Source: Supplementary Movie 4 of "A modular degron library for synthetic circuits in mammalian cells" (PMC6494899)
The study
The authors build a set of degradation tags (degrons) that alter protein half-life, and use them in human cells to tune gene circuits, including a synthetic pulse generator triggered by doxycycline.

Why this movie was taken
It is a control in which the pulse generator is incomplete. HEK-293 cells were transfected with rtTA (the doxycycline sensor), a Fast-FT fluorescent timer reporter carrying the destabilizing 3xUbVR tag, and the 3xUbVR-tagged repressor L7Ae, which can bind the reporter's mRNA. The time-delay element TtgR-VP16, which normally drives L7Ae expression, was left out. Doxycycline was added. Three panels show the same field: bright-field (top left), the blue form of Fast-FT (top right) and its red form (bottom left); the timer protein matures from blue to red. There is no Citrine marker for L7Ae here. Images were taken every 20 min for about 40 h; the clock reads h:min:s. Scale bar 100 µm.

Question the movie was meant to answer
With this element missing, what happens to blue and red reporter fluorescence over time after doxycycline is added?

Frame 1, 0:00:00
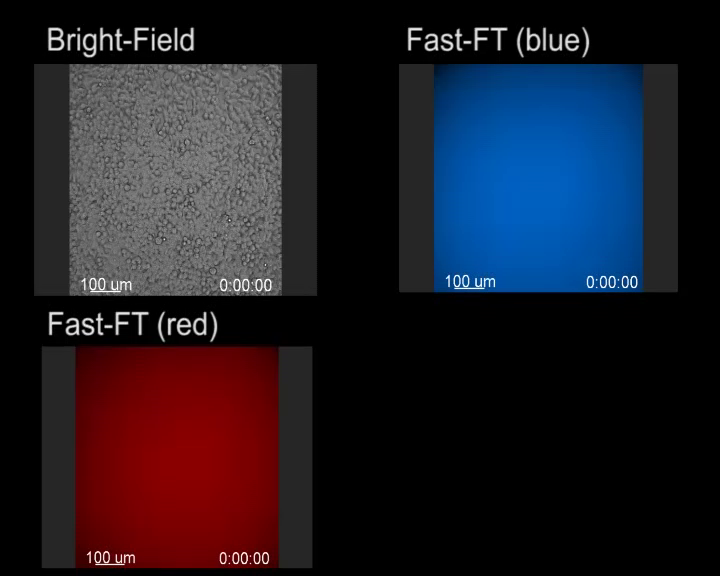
HEK-293 cells are about to be tested for whether they can end a gene-expression pulse when the circuit lacks its delay arm. In the full circuit, doxycycline lets rtTA bind and activate its target promoters, so the cells make Fast-FT and, presumably in parallel, TtgR-VP16. TtgR-VP16 then drives L7Ae, which binds the reporter mRNA and blocks its translation, while the 3xUbVR degron sends existing reporter to the proteasome. Late repression plus rapid clearance should give a rise and then a fall. Here L7Ae lacks its activator, so apart from promoter leak, the reporter should climb and then plateau where synthesis balances degradation and dilution by division. Fast-FT adds an age readout: in published work its blue form appears within minutes and matures to red over several hours, so blue reports recent synthesis and red reports molecules that escaped degradation long enough to mature.

At time zero the reporter is effectively off. Neither channel resolves a cell-shaped signal, and the smooth glow, brightest centrally, is background and uneven illumination rather than expression. The cells form a dense, mostly attached layer with scattered rounded ones, dividing or loosely attached, so plenty of cells are present to respond; which ones took up the plasmids cannot yet be seen.

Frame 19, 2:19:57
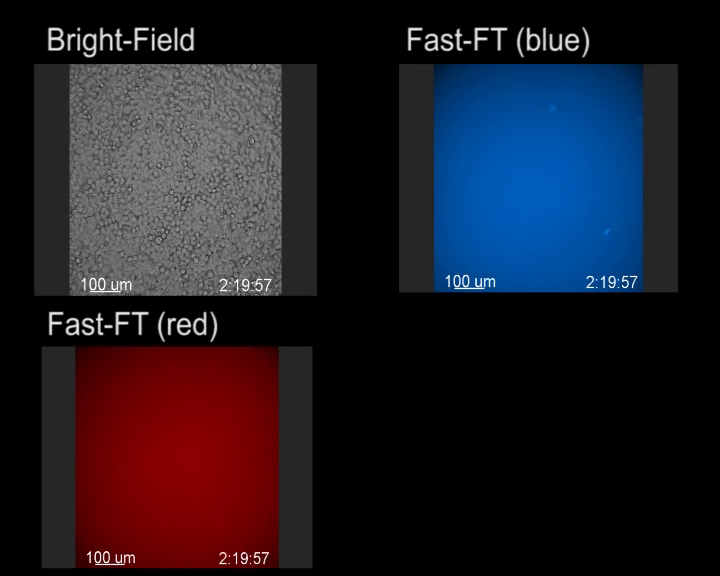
The first cells have begun translating Fast-FT, so doxycycline has reached rtTA and the reporter promoter is active. No cell stands out in the blue form for the first hour. One then emerges faintly by about 1.5 h, a second is visible by 2 h, and by 2:20 there are two clear cells and a probable third at the field edge. Each brightens steadily in place, as expected of a cell accumulating protein. The lag probably covers doxycycline entry, transcription, mRNA export, translation and formation of the blue chromophore, plus the time for synthesis to outrun 3xUbVR-driven degradation and exceed background.

No cell is yet detectable in the red form, which fits molecules too young to have matured, though the degron may also be removing many before they do. The early responders are few among a dense layer, probably those that took up the most reporter and rtTA plasmid; the others may be untransfected or still below detection.

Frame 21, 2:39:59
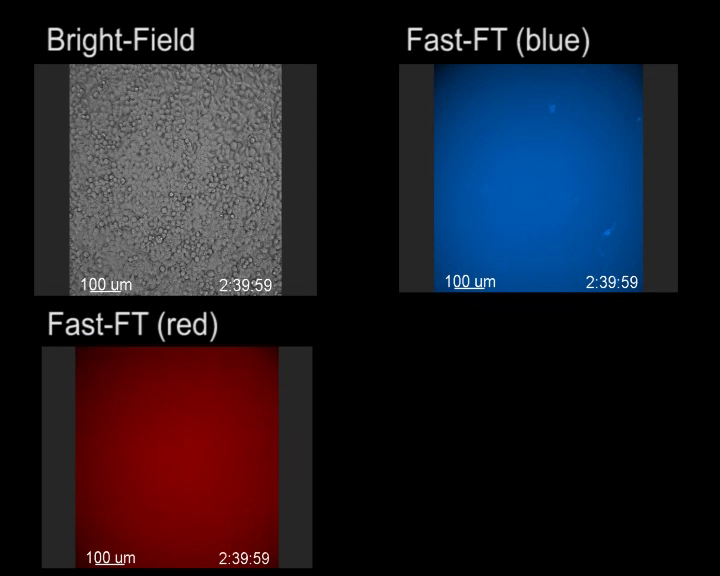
The early responders are still making Fast-FT faster than 3xUbVR-directed degradation removes it. The two clear cells stand out more strongly in the blue form than 20 min ago, each by roughly half once local background is allowed for, and the probable third at the field edge strengthens too. The brighter one now shows a spindle-like body with a thin process, suggesting that reporter fills the cytoplasm of a spread, attached cell. Bright-field sharpness holds, so this is real accumulation, although one 20 min step is too short to give a dependable rate.

A few very faint patches, one near the brighter cell, may be further cells approaching detection, but they need later frames to confirm. No cell is resolved in the red form, so there is still no detectable mature pool. Continued accumulation fits an unrepressed reporter, but at this stage the complete circuit would probably also be rising, so this does not yet test the missing arm.

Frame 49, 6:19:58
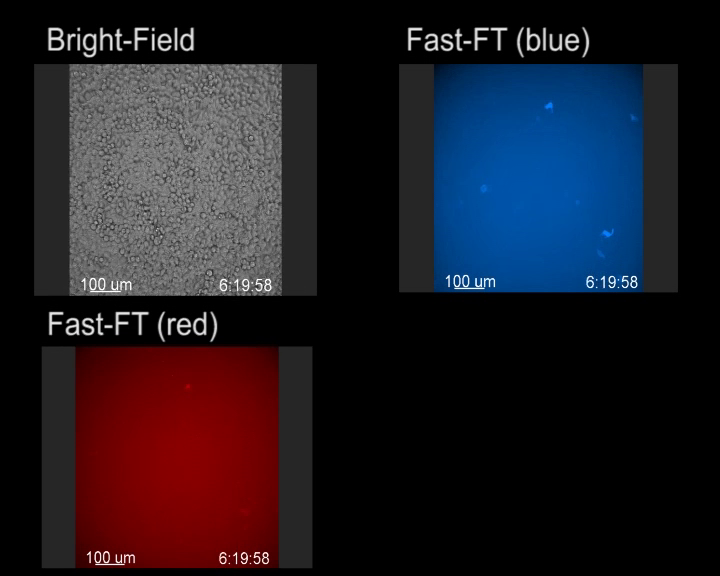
The earliest responders now hold Fast-FT old enough to have matured, while still making new protein. A compact red-form signal emerges at about 4:20 in the upper of the two original cells and strengthens through 6:20; a much fainter one rises over the spindle-shaped cell only from about 5:30. Red thus trails blue by roughly 2 to 3 h in the upper cell and about 4 h in the spindle cell. That fits timer maturation, which in purified Fast-FT reaches half-maximal red only at about 7 h [PMC8952768], so these lags mark first detection. They also show that some tagged molecules escape the proteasome long enough to mature. The faint red is probably a small surviving fraction, since 3xUbVR destroys many molecules first.

Both cells keep gaining blue signal as they change shape, so synthesis still outpaces loss and no repression is visible; from about 4:20 their brightest parts reach the top of the display range, so later gains show mainly as area. The edge cell is now confirmed, as is the faint patch beside the spindle cell. Another cell across the field becomes clear by about 4:20, with one or two dimmer candidates. This staggered onset probably reflects differing plasmid doses. A falling blue signal would be the first sign of L7Ae leak; none has appeared yet.

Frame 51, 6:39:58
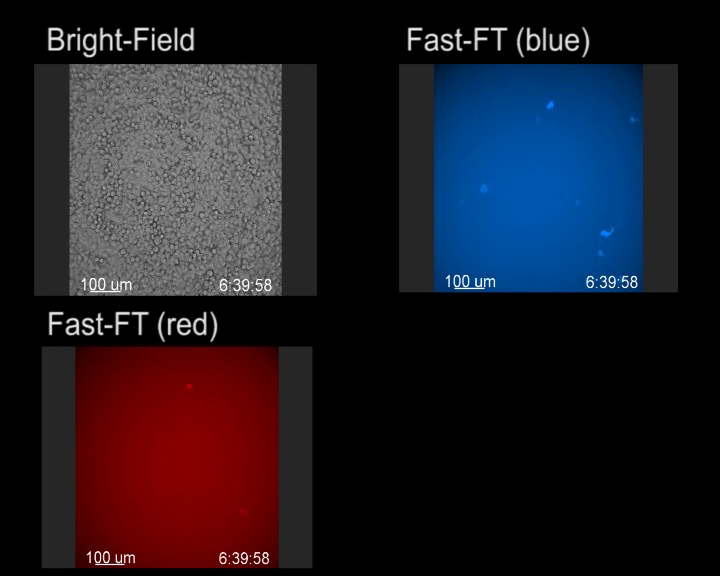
The reporter cells stay in the accumulation phase, with no sign that L7Ae is shutting off translation. Every cell seen in the blue form 20 min ago is still there. Three dim candidates, one near the upper original cell and two in mid-field, persist in place, so they are probably real low expressers rather than background.

Cell shape changes too. The upper cell, the neighbour of the spindle cell and the edge cell each draw into a more compact body, while the spindle cell keeps its curved process. HEK-293 cells often remodel their edges this quickly, and a thicker cell puts more fluorophore in the light path. Several weak cells also brighten in the same step, which suggests that part of the change comes from the image, so it need not mean faster synthesis.

The mature form remains confined to the same two original cells, compact in the upper one and faint in the spindle cell, and it climbs in both, continuing the rise since about 4:20 as earlier protein ages. The later responders still show none, as expected if their protein is younger or scarcer.

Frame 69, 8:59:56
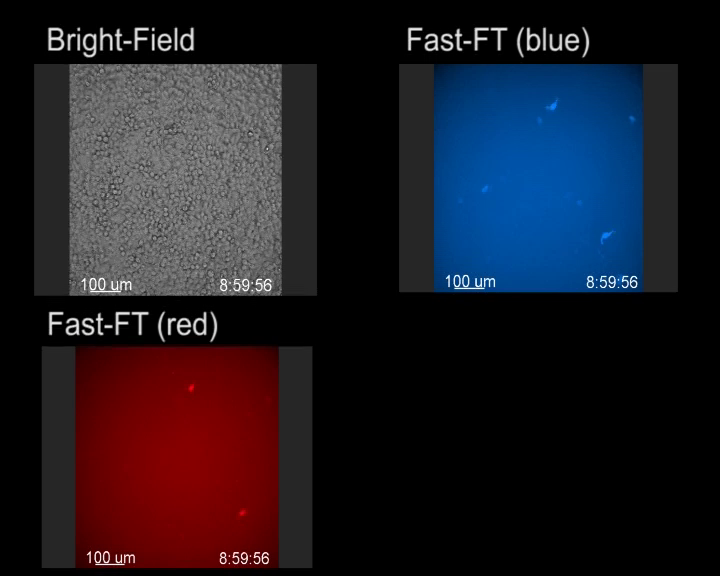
The mature Fast-FT pool is now building in both original responders. Red-form signal strengthens steadily in the upper cell, and the spindle cell goes from barely detectable to a distinct compact signal. Both stay bright in the blue form while the upper cell extends a process and the spindle cell's body lengthens, so new protein is still replacing what matures or is degraded. The upper cell's blue signal grows by about a third, mostly as it covers more area, while the spindle cell's gains little. Both are at the top of the display range, so whether synthesis has reached balance with maturation and proteasomal loss cannot be read here.

The low expresser near the upper cell becomes clearer, confirming it as a late responder, and a blurred, weak signal begins to show at the lower edge. The edge cell gains a first trace of red. In contrast, the spindle cell's neighbour fades from about 7:00 and is almost undetectable by 9:00, with no red form resolved. L7Ae leak could do this, but so could flattening, detachment, death or falling transcription; one cell cannot decide it. The two strongest expressers show no such shutdown.

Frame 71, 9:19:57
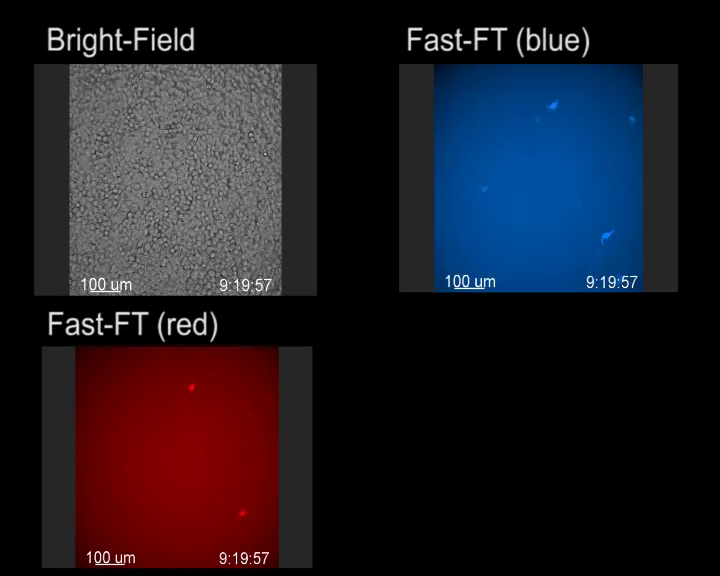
The two strongest expressers still make enough Fast-FT to offset maturation and degradation. Their blue form stays bright, and the mature pool in both edges up by about a tenth in 20 min, in line with its earlier climb. The spindle cell holds its shape, while the upper cell's fine extensions become less distinct, through retraction or loss of sharpness.

The weaker expressers dim together in the blue form: the cell near the upper one, the one across the field and the mid-field candidates, some of which drop to background. The edge cell changes little. A short-lived tagged protein could fall this fast if translation stopped, but leaked L7Ae would have to act in several separate cells within one interval. The bright-field layer stays as sharp as before while the fluorescence background drops slightly in the same step, so an imaging or video-encoding change that hides cells already near background is the likelier cause. If they return, a shared shutdown becomes unlikely; if they keep fading, L7Ae leak or falling transcription becomes plausible.

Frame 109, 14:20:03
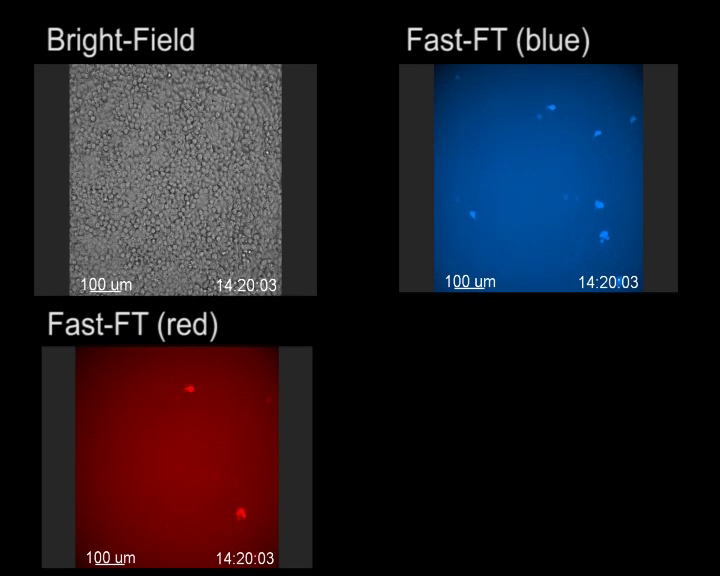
More cells are now entering the on-state than leaving it, so the population shows no coordinated repression. Three new strong blue-form expressers emerge from about 11:00 to 12:40 and brighten steadily: one beside the former spindle cell, one between the upper and edge cells, and one across the field. A blurred responder at the lower edge, partly hidden by the clock, also brightens, and a weak one appears at the far upper margin. The rapid late rise suggests delayed promoter activation, perhaps after mitosis let plasmid into the nucleus, as in HeLa cells, where transfected DNA was expressed only after division [PMC8776997]. None of the three has a clear red form yet, as expected of young protein.

The original responders keep maturing Fast-FT. The spindle cell rounds by about 11:40 and swells into a lobed body with stronger red; by 14:00 small buds sit on its rim, which looks more like blebbing than division. The upper cell's red persists and strengthens while its blue-form signal shrinks by about a third, through compaction, slower synthesis or both. The edge cell shows a faint red.

The upper cell's neighbour and the mid-field pair remain visible, which argues against shared shutdown at 9:20. The older cell across the field did fade, even as the separate newcomer near it brightened; leak, falling transcription or cell loss could explain that single case.

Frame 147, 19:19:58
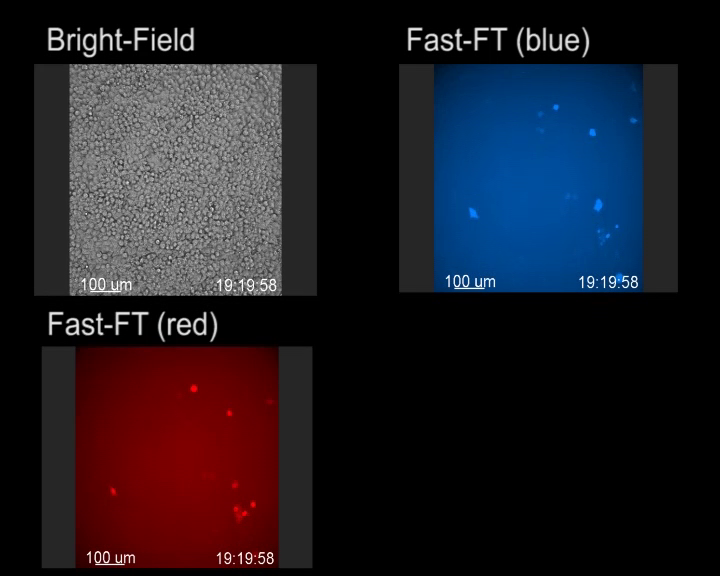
The later responders now build a mature Fast-FT pool while still translating new protein, so their promoters remain active without effective L7Ae repression. The three late strong expressers stay bright in the blue form, and the cell across the field enlarges. Faint red-form signal appears in them between 15:00 and 16:00, strengthening by 19:20. This repeats the blue-then-red order, with a lag of roughly 3 to 4 h set by both maturation and detectability. The blurred lower-edge responder, on since about 8 h, levels off at its brightest and gains its first red, while the weak cell at the far upper margin fades by 18:00.

The original spindle cell takes another course. Between 15:00 and 16:00 its budded body breaks into several small, separated pieces, one of them moving clear of the rest, and their blue form drops by about half while red persists. Blebbing followed by more than two compact pieces suggests apoptotic fragmentation, though separation of clustered daughters remains possible. Death would halt synthesis and could spare already matured protein, so this need not mean L7Ae leak. The upper original cell rounds and shifts further toward red, its blue signal shrinking, which probably reflects reduced synthesis or stress.

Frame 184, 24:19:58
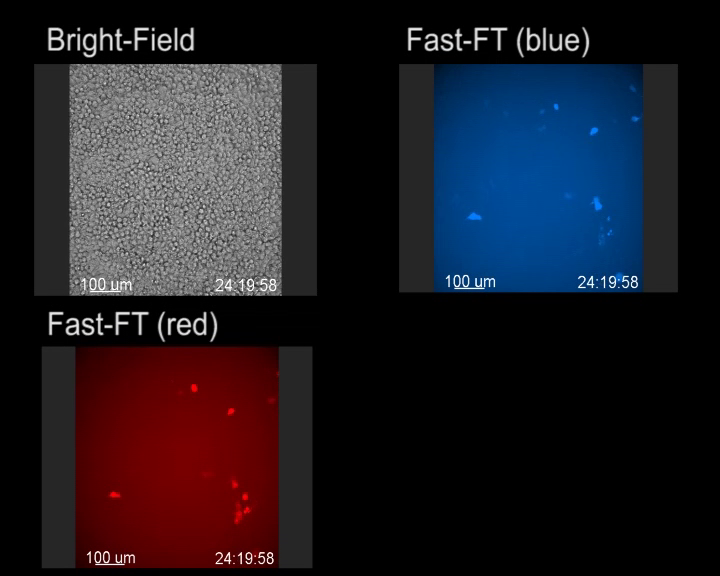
The strong late expressers have moved into a sustained phase, in which new Fast-FT replaces what matures or is degraded. The cell across the field, the newcomer beside the fragmented spindle cell and the one between the upper and edge cells all stay bright in the blue form for five more hours while reshaping, with the first flattening into a broad triangle. Red strengthens in the first and third but stays weaker in the second. Effective L7Ae repression should have drained such a short-lived blue pool, so any leak is probably too small to matter.

The upper original cell keeps a small blue signal beside strong red, so it is probably still synthesizing slowly rather than shut off.

The spindle cell's pieces shift and cluster, their blue dimming further while red persists. That fits mature protein outlasting synthesis in dying remnants, though faint residual blue keeps surviving daughters possible. Low expressers vary singly: one of the mid-field pair fades, while a cell at the upper edge becomes clearer.

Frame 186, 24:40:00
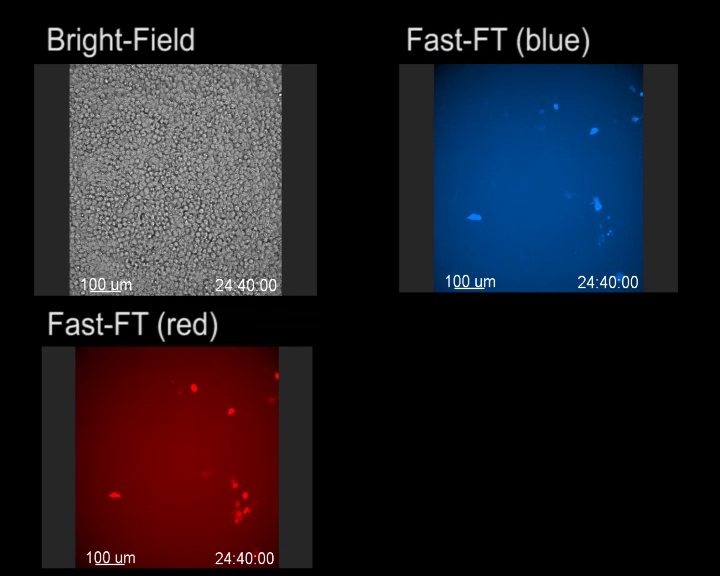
The established expressers stay in their sustained phase, with no drop in the blue form that would suggest L7Ae repression. The broad triangular cell draws its peak down into a flatter, more elongated shape, while its blue and mature signals stay bright, so this is probably ordinary edge remodelling rather than a change in synthesis.

The one new signal, at the field edge just above the original edge cell, is compact and bright in the blue and red forms together. Red takes hours to mature, so this cell did not switch on within 20 min. It had been expressing out of view and has now moved or rounded into the field, as the sliver of red at that spot in the previous frame supports. A bright, refractile body there in bright-field suggests a rounded, perhaps loosely attached cell.

The spindle cell's pieces shift only slightly and keep their red, so their fate remains unresolved.

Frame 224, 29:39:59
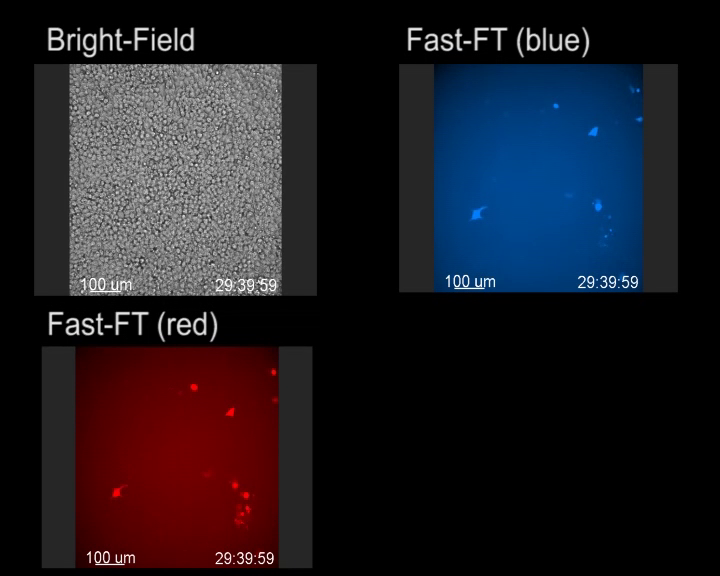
The strongest late expressers are still adding reporter or spreading it wider, 17 to 19 h after they switched on. The cell across the field pulls out of its flattened form by about 26:20, sends out a long process and then becomes star-shaped, while the cell between the upper and edge cells spreads into a triangle. Both forms of Fast-FT fill these new shapes, and their summed signal rises by about 35 to 55%, so the cells are attached, motile and still translating; they sit at the top of the display range, so a true balance of synthesis and loss cannot be judged. A blue pool this persistent argues against meaningful L7Ae leak in them.

The newcomer beside the fragmented cell instead contracts into a compact body with a small bud, its blue still bright; rounding before division or early stress could explain this.

The spindle cell's remnants break into finer, more scattered red specks with little blue, beside a few compact bright ones, which strengthens the case for death over surviving daughters. The lower-edge expresser fades nearly to background in place and in both forms, so its reporter is being lost rather than carried out of view. The upper cell's dim neighbour also fades, blue ahead of red. Falling transcription, L7Ae leak or cell decline could each do this, but these losses remain scattered, unlike circuit-wide repression.

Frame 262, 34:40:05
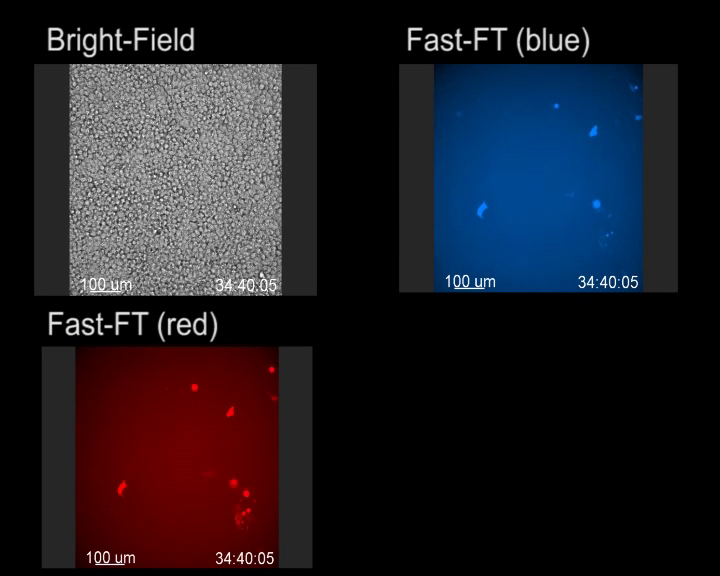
The strongest expressers are still translating Fast-FT more than 21 h after they switched on, so loss of the delay arm still leaves the reporter without an evident off-switch. The cell across the field pulls in its star-like processes and becomes a crescent by about 32:00. It and the triangular cell stay bright in both forms, as expected if new synthesis keeps replacing a short-lived blue pool.

The newcomer beside the fragmented cell loses its bud and becomes a single compact body with strong blue and growing red. No daughter pair appears in five hours, so my suggestion of rounding before division now looks unlikely; a poorly spread or mildly stressed cell fits better.

Two compact cells shift toward the mature form. The upper original cell's blue shrinks slightly further while its red persists, and the rounded cell that entered at the upper edge loses roughly half its blue while its red stays strong. Slower synthesis explains both; stress in poorly spread cells could cause it, and L7Ae leak is not excluded. The dead cell's remnants scatter into finer red specks with dwindling blue, probably debris carrying mature protein. A faint blue patch on the far upper side, with no red form resolved, may be a very late responder.

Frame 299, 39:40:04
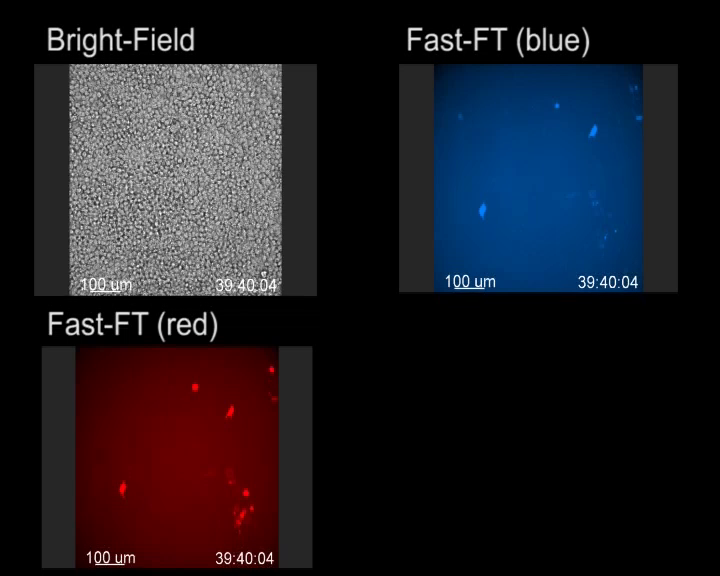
Two of the late strong expressers still hold bright blue and mature Fast-FT near 40 h, and the original edge cell, on since about 2:20, keeps a steadier, dimmer blue, so without the delay arm the population shows no coordinated end to its pulse. The crescent-shaped cell across the field tightens into a short spindle and the triangular cell elongates, both still remodelling while new synthesis replaces short-lived blue protein.

The newcomer beside the dead cell's remnants ends abruptly instead. From about 36:00 it swells by roughly a third to a half in area and looks more diffuse in red. It is still bright at 38:00, then by 38:20 it has lost about nine-tenths of its blue and four-fifths of its red, leaving a faint ghost in place. L7Ae repression should drain blue first and spare mature red for longer, so swelling followed by simultaneous loss points to membrane rupture and leakage of cytoplasm; detachment would probably have left no ghost. My "mildly stressed" reading was therefore too mild: this cell was probably dying. The cause is unknown; crowding, transfection stress or phototoxicity could contribute.

The upper original cell and the rounded upper-edge cell keep strong red with little blue. The faint far-upper patch brightens slowly without resolved red, supporting a late, weak responder.

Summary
Doxycycline activates rtTA, which switches on Fast-FT transcription. The 3xUbVR degron directs the protein to the proteasome, while surviving blue molecules mature to red. Without TtgR-VP16, L7Ae should stay near leak level, so translation should continue.

No cells were resolved at 0:00. The first blue expressers emerged by 1.5 to 2:20, and red followed from about 4:20, consistent with maturation. A second strong group switched on at 11:00 to 12:40 and showed red at 15:00 to 16:00. Summed blue in the field rose until about 29 h and then sagged only slightly until one bright cell was lost; summed red rose until about 37 h. Two of the second group, the cell across the field and the one between the upper and edge cells, were still bright at 39:40, about 27 to 28 h after onset. The dimmer original edge cell kept its blue for over 37 h. Synthesis therefore probably kept replacing lost protein.

Other cells diverged. The original spindle cell budded, then fragmented at 15:00 to 16:00, and its pieces kept red; the upper original cell and a rounded cell at the upper edge shifted toward red; another strong expresser swelled and lost both forms between 38:00 and 38:20. Weak cells faded individually.

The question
Both forms rise, blue first and red hours later, and persist in the strongest surviving cells instead of falling together as a pulse. The 6:19:58 frame shows blue ahead of red, 14:20:03 shows new blue expressers still joining, and 24:40:00 and 39:40:04 show both forms sustained.

The paper's other movies support this. With the complete circuit (Movie 1), summed blue peaked by about 8 h and was nearly gone by 24 h; red peaked later and was gone by about 32 h. With rtTA and reporter alone (Movie 3), both forms persisted to 40 h, as here.

The answer still has limits. It rests on about a dozen asynchronous cells in one field, and the bright ones reach the top of the display range, so a steady plateau cannot be proved. Two strong cells were lost, probably to death. Declining blue in the upper and upper-edge cells could reflect weak L7Ae leak, although in Movie 3 summed blue also sagged by about a fifth after 24 h without L7Ae. L7Ae has no marker and here sits on a plasmid separate from the reporter, so some expressers may lack it.

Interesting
First, cells switched on in waves hours apart. Late plasmid entry into the nucleus could explain this: in HeLa and U2OS cells, transfected DNA was expressed only after mitosis [PMC8776997]. Dose or promoter state could too. Movie 3 shows similar stragglers, so L7Ae is not needed for it. Timing: confident; cause: low confidence. A constitutive co-transfected marker plus a nuclear marker, with and without cell-cycle arrest, would test it.

Second, the long-lasting expressers produced no evident daughter pair in over a day, while the surrounding layer looked more tightly packed, and two other strong expressers apparently died. High expression, activator toxicity or light damage could stop division. Moderate on the pattern, low on cause. Compare division and caspase activity across rtTA doses, reporter doses and illumination, including untransfected cells.

Third, red persisted for about 24 h in the spindle cell's remnants without clear loss, and beside weak blue in the upper cell. In Movie 1 the brightest cell's red fell by more than half in about 2.5 h once its blue was gone, so mature tagged protein can be cleared quickly. Proteasome activity may fail in dying cells, or some mature protein may lose or hide its degron; slow synthesis may feed the upper cell. Observation fairly sure; mechanism a guess. Use a cycloheximide chase with and without proteasome inhibition, blots for tag cleavage, and a viability dye.

